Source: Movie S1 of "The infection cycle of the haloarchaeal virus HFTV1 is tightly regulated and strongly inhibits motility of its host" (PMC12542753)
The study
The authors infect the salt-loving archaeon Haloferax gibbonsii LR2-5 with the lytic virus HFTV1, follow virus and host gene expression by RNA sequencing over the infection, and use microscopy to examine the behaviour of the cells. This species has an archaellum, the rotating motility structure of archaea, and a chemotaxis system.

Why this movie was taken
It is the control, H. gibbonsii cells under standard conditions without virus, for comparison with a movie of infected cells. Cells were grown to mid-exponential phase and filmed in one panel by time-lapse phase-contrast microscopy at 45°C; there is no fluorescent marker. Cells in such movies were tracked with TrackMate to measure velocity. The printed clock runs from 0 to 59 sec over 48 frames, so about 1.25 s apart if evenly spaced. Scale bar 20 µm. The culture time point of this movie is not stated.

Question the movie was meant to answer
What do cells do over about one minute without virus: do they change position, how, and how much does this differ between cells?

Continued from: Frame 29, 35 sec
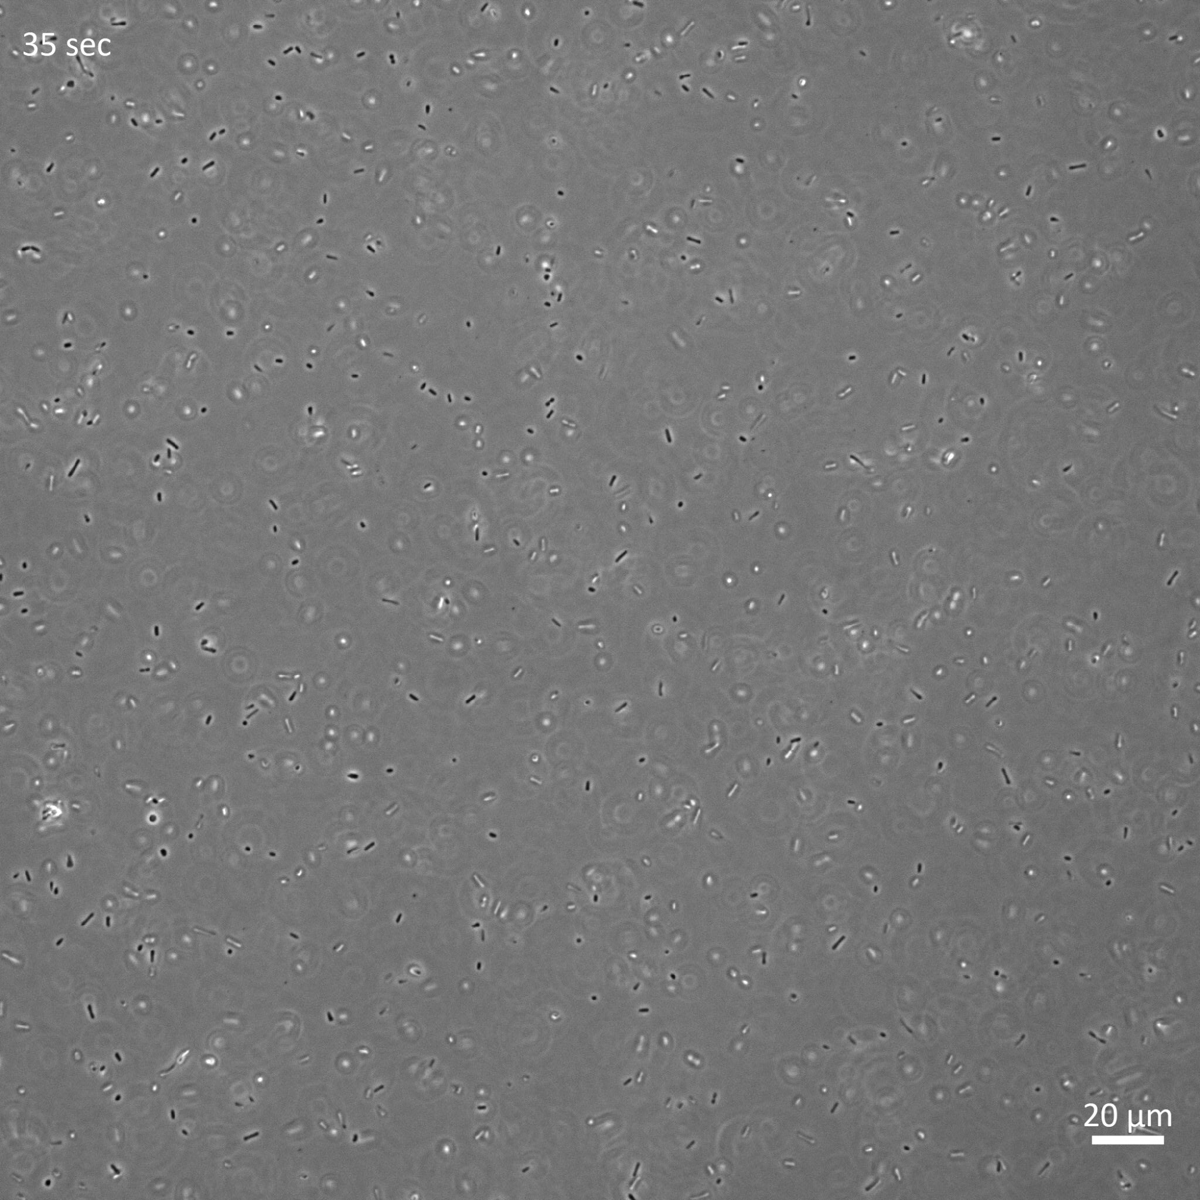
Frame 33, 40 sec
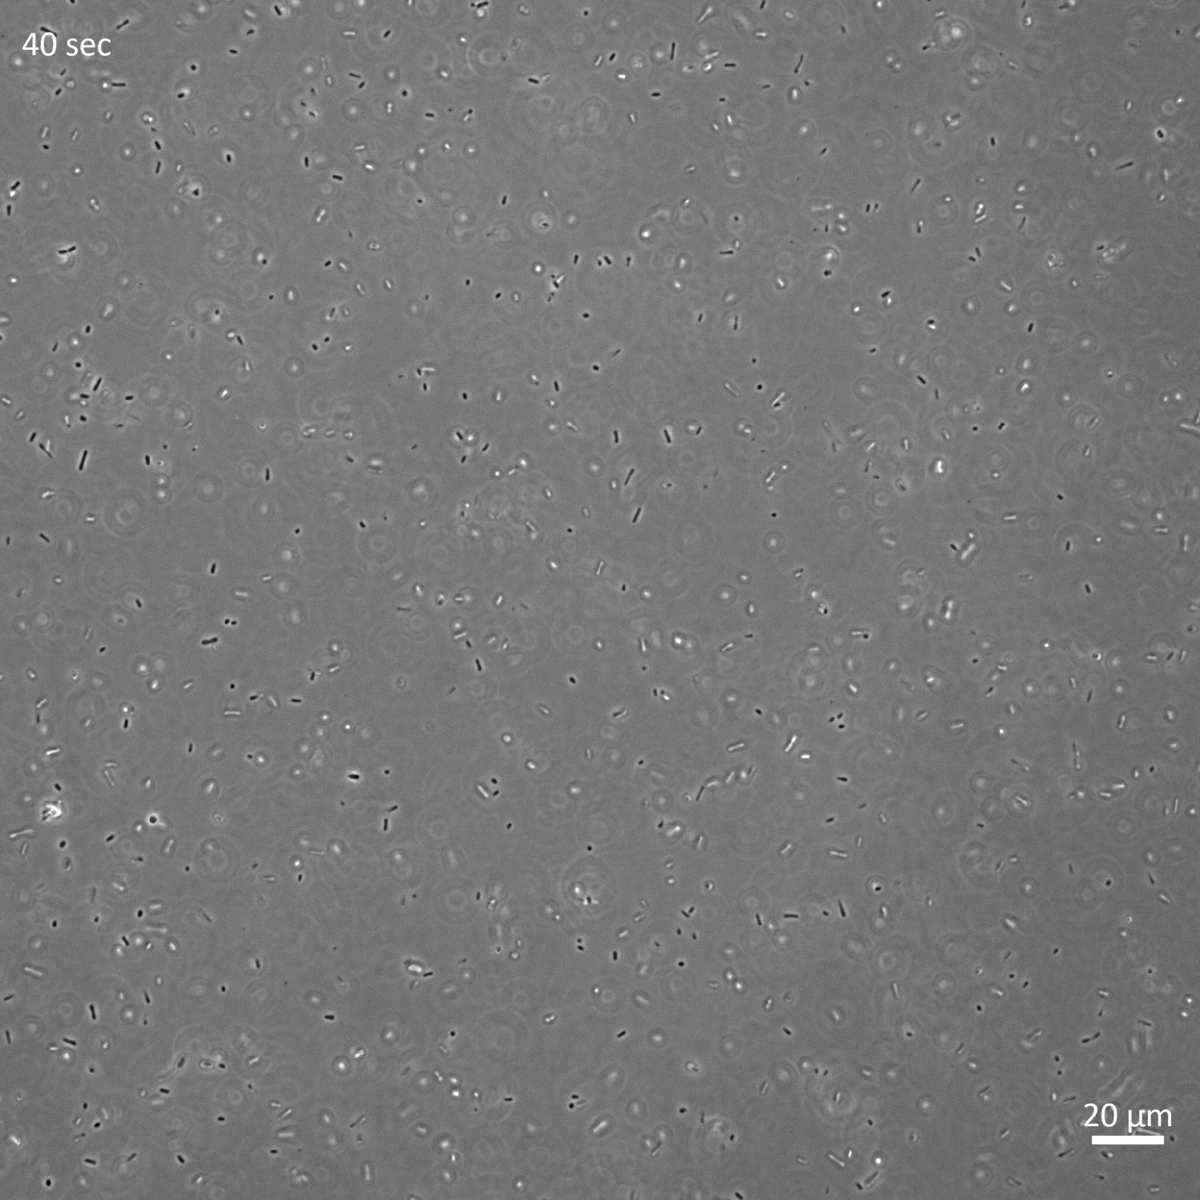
The swimmers keep running at an unhurried pace, and two of them show that sharing a direction need not mean sharing a current. Two neighbouring rods, each moving near its long axis, cover about 12 µm in 5 s (around 2.5 µm/s) along similar headings; one steepens gradually as it goes. A rod beside their path keeps its place and angle throughout, so it is probably attached, while a short cell some distance away goes about 12 µm on a markedly different heading. Archaellar drive in each swimmer therefore explains the movement better than flow. None of these three clearly reverses.

Another rod advances about 10 µm, near 2 µm/s, while its axis swings through vertical. Its path stays fairly straight despite that turn, so Brownian turning or drift may add to any thrust.

A long rod elsewhere shifts only 2 to 3 µm as it steepens, which Brownian motion could explain. The large clump and broad oval cell hold their places, so the mixture of swimming and stationary cells persists.

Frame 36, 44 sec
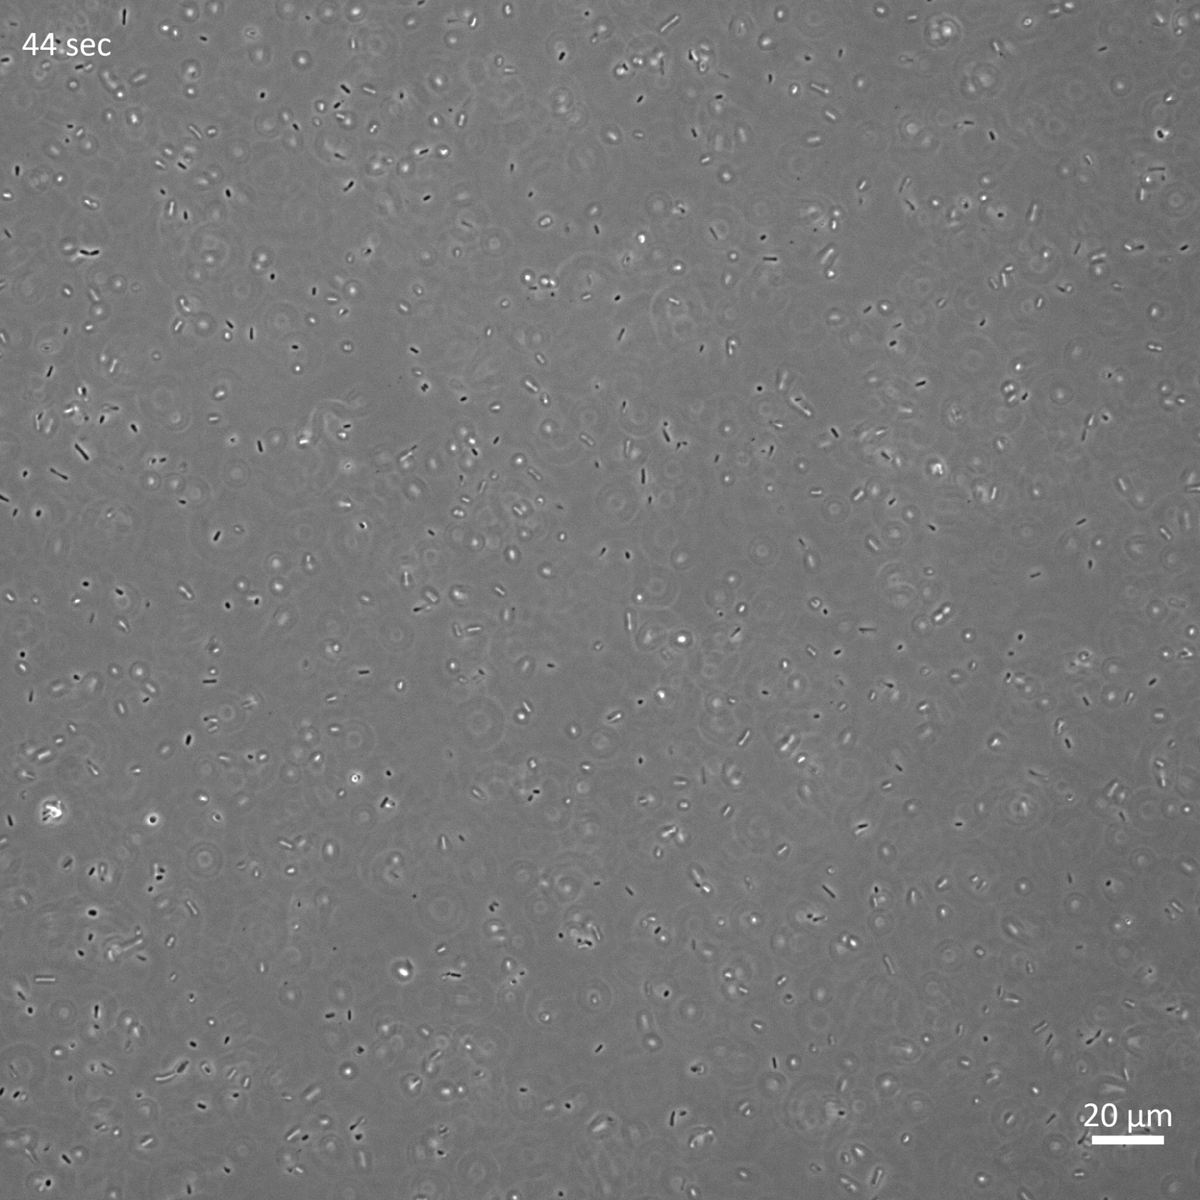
The swimmers keep running, but some slow within a run without turning back, so speed varies within a cell as well as between cells. One long rod covers about 10 µm near its long axis in 3.75 s, in steps of roughly 5, 3.5 and 2.5 µm. Weaker archaellar thrust, drag near the glass or steeper travel in depth could each explain that.

Elsewhere a rod goes about 6 µm, most of it in the first step, and slows as it comes beside a short cell, where contact may hinder it. Its neighbour, within about 20 µm, moves at an even 1.5 µm/s along its own axis in roughly the opposite direction, so the two share no current.

A two-lobed body, either a dividing cell or a touching pair, stays within about 2 µm while turning some 30°, which Brownian motion could explain. One rod and the large clump hold their places, consistent with attachment. None of the three swimmers clearly reverses.

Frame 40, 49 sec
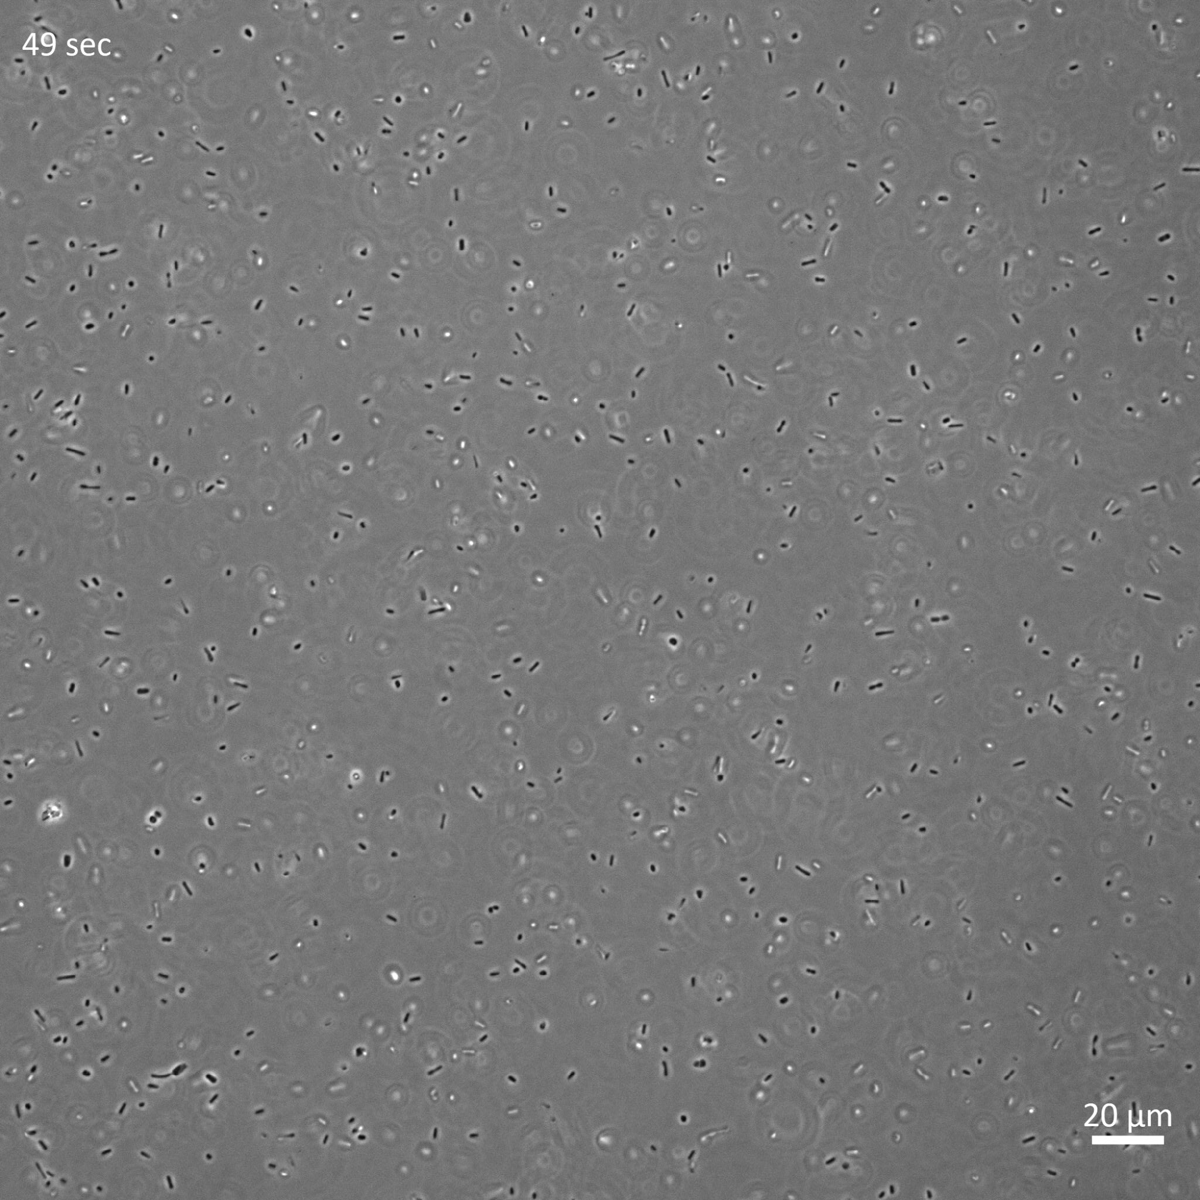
The swimmers keep running, and two of them now converge, which again cannot come from a shared current. These short rods approach from nearly opposite sides, moving about 6.5 and 5 µm in the last 2.5 s (2 to 2.6 µm/s); their gap closes from roughly 15 to 6 µm, without contact.

A long rod advances only about 5 µm in 5 s, but in small, even steps along its axis. That persistence exceeds what Brownian motion would usually give, so weak archaellar thrust or strong drag is likelier, perhaps helped by the slow common drift. Nearby, the two-lobed body stays within about a micrometre while turning roughly 30°, perhaps loosely held. The large clump remains fixed.

Many cells turn dark together between 46 and 47 sec, fixed ones included, so this is a refocusing step rather than a physiological response. It ends a slow loss of focus that had thinned the dark cells from about 15 sec on. Of the two stout oval cells, the larger stays bright through the step, so it lies at another depth, and the smaller one shows its ring both before and after, so it is again tipped upright. Focus alone therefore explains neither. The refocused swimmers are no faster than before. No tracked swimmer clearly reverses.

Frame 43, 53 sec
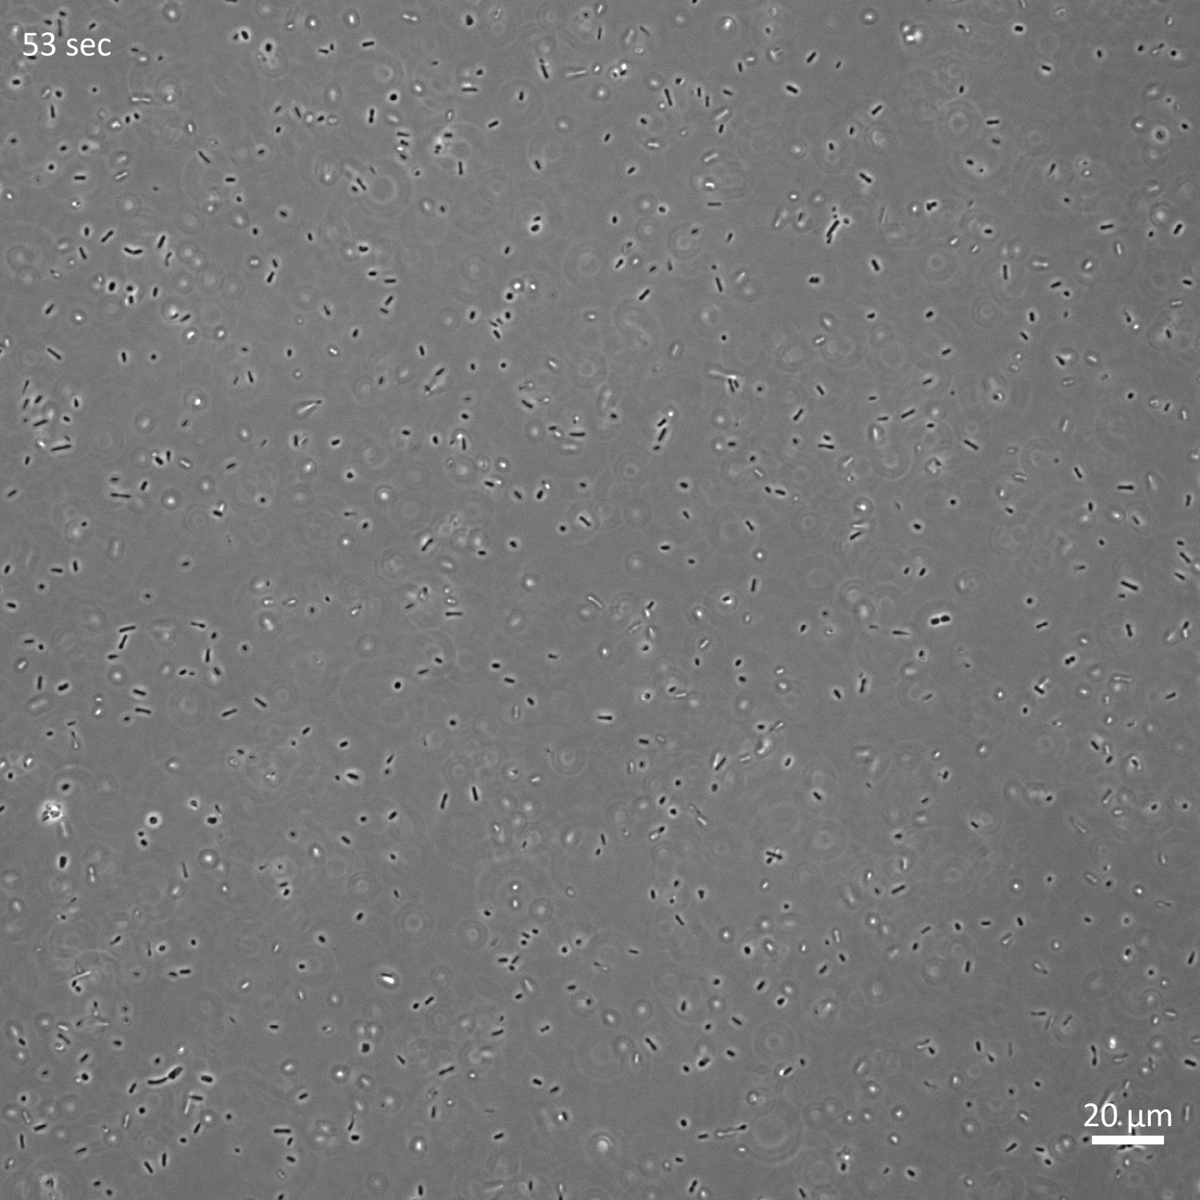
The swimmers keep running, and two neighbouring long rods, about 10 µm apart at first, move in opposite directions. One covers about 8.5 µm in 3.75 s in fairly even steps near its long axis, about 2.3 µm/s, so sustained archaellar drive is likely. The other goes only about 4 µm, near 1 µm/s, while its axis swings roughly 30° in one sense. Its consistent direction suggests weak thrust, but a slow drift with Brownian turning remains possible. A shared current cannot explain both.

Another slow rod advances about 4 to 5 µm along its axis, whereas one beside a different slow mover stays within about a micrometre of its place with little turning, as expected of an attached cell. An out-of-focus cell turns while shifting only about 3 µm, so turning alone still does not show an active motor.

The large clump stays fixed and the two-lobed body remains nearly in place. None of the tracked swimmers clearly reverses, although faster cells remain hard to match.

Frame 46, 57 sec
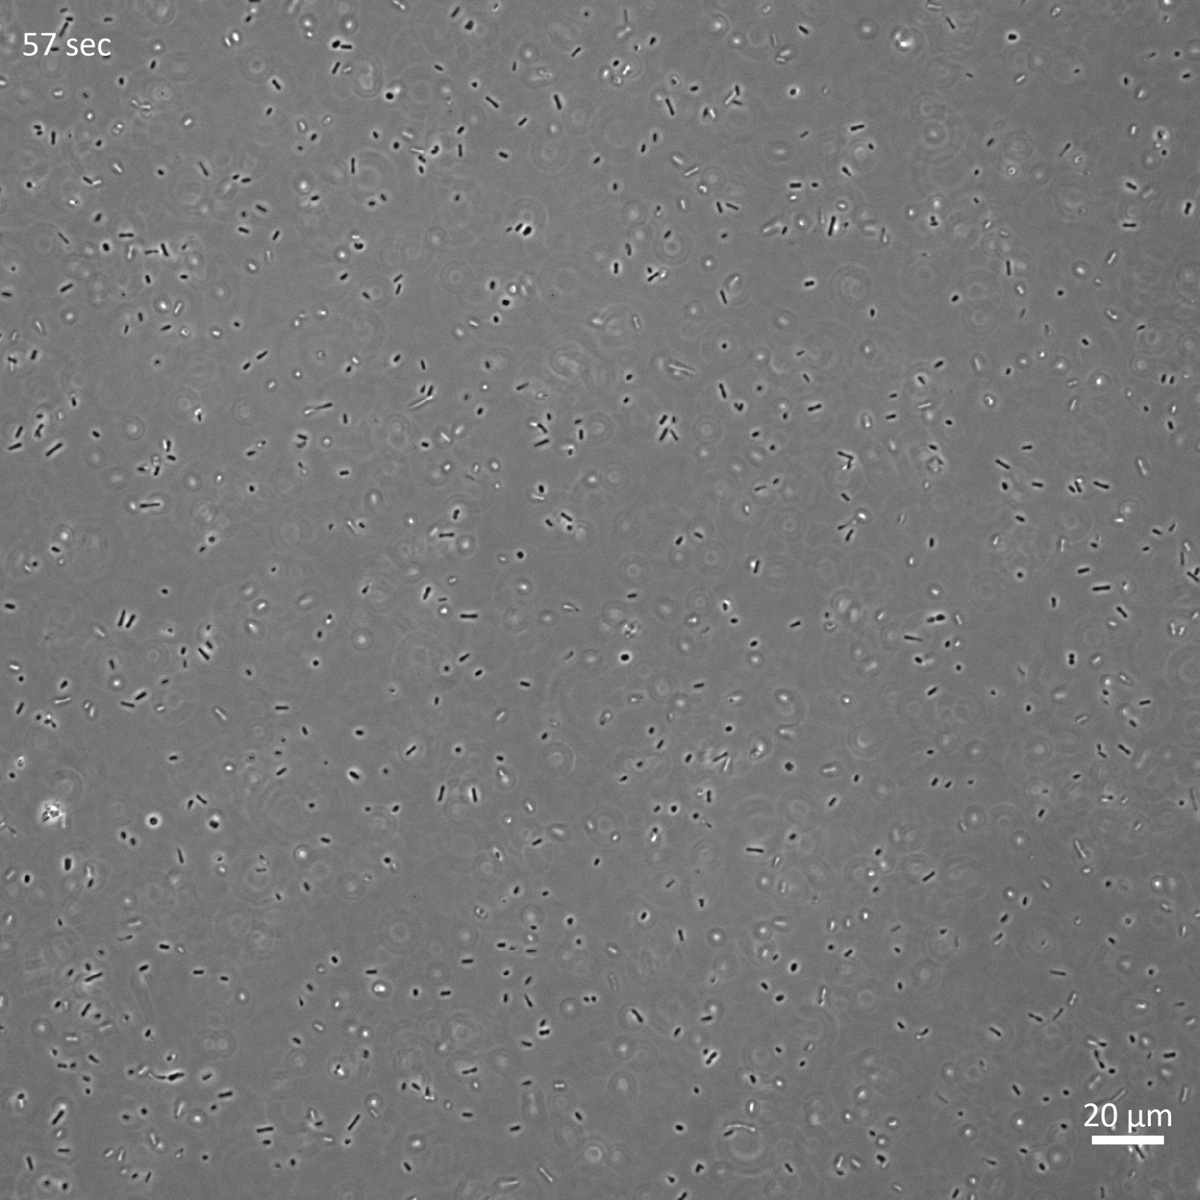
The swimmers are still running, and brief contact again fails to hold them. One long rod crosses another cell at first, then emerges and continues along its own axis, covering about 4 µm in the last 2.5 s (1.6 µm/s); what becomes of its partner is ambiguous. A rod about 35 µm away goes roughly the opposite way, about 9 µm in three fairly even steps, near 2.5 µm/s, so steady archaellar thrust is likelier than a current.

The two-lobed body rocks back and forth within about 1 µm, while the long rod beside it creeps 4 µm along its axis in one direction. Only the latter suggests weak drive; the rocking fits a loosely held cell. Another rod and the large clump stay fixed.

Without virus, then, motility persists to nearly the end of the minute, but the swimmers have slowed together. The median straight run is now about 1.8 µm/s, against 2.8 µm/s in the first 10 s, and runs above 4 µm/s are nearly gone, while the share of followed cells that swim is still about half. Most of the fall came in the first 25 to 30 s. Speeds did not recover when focus did, so a changed focal plane is an unlikely cause; cooling, oxygen or energy supply remain guesses. No tracked reversal is clear at this frame spacing.

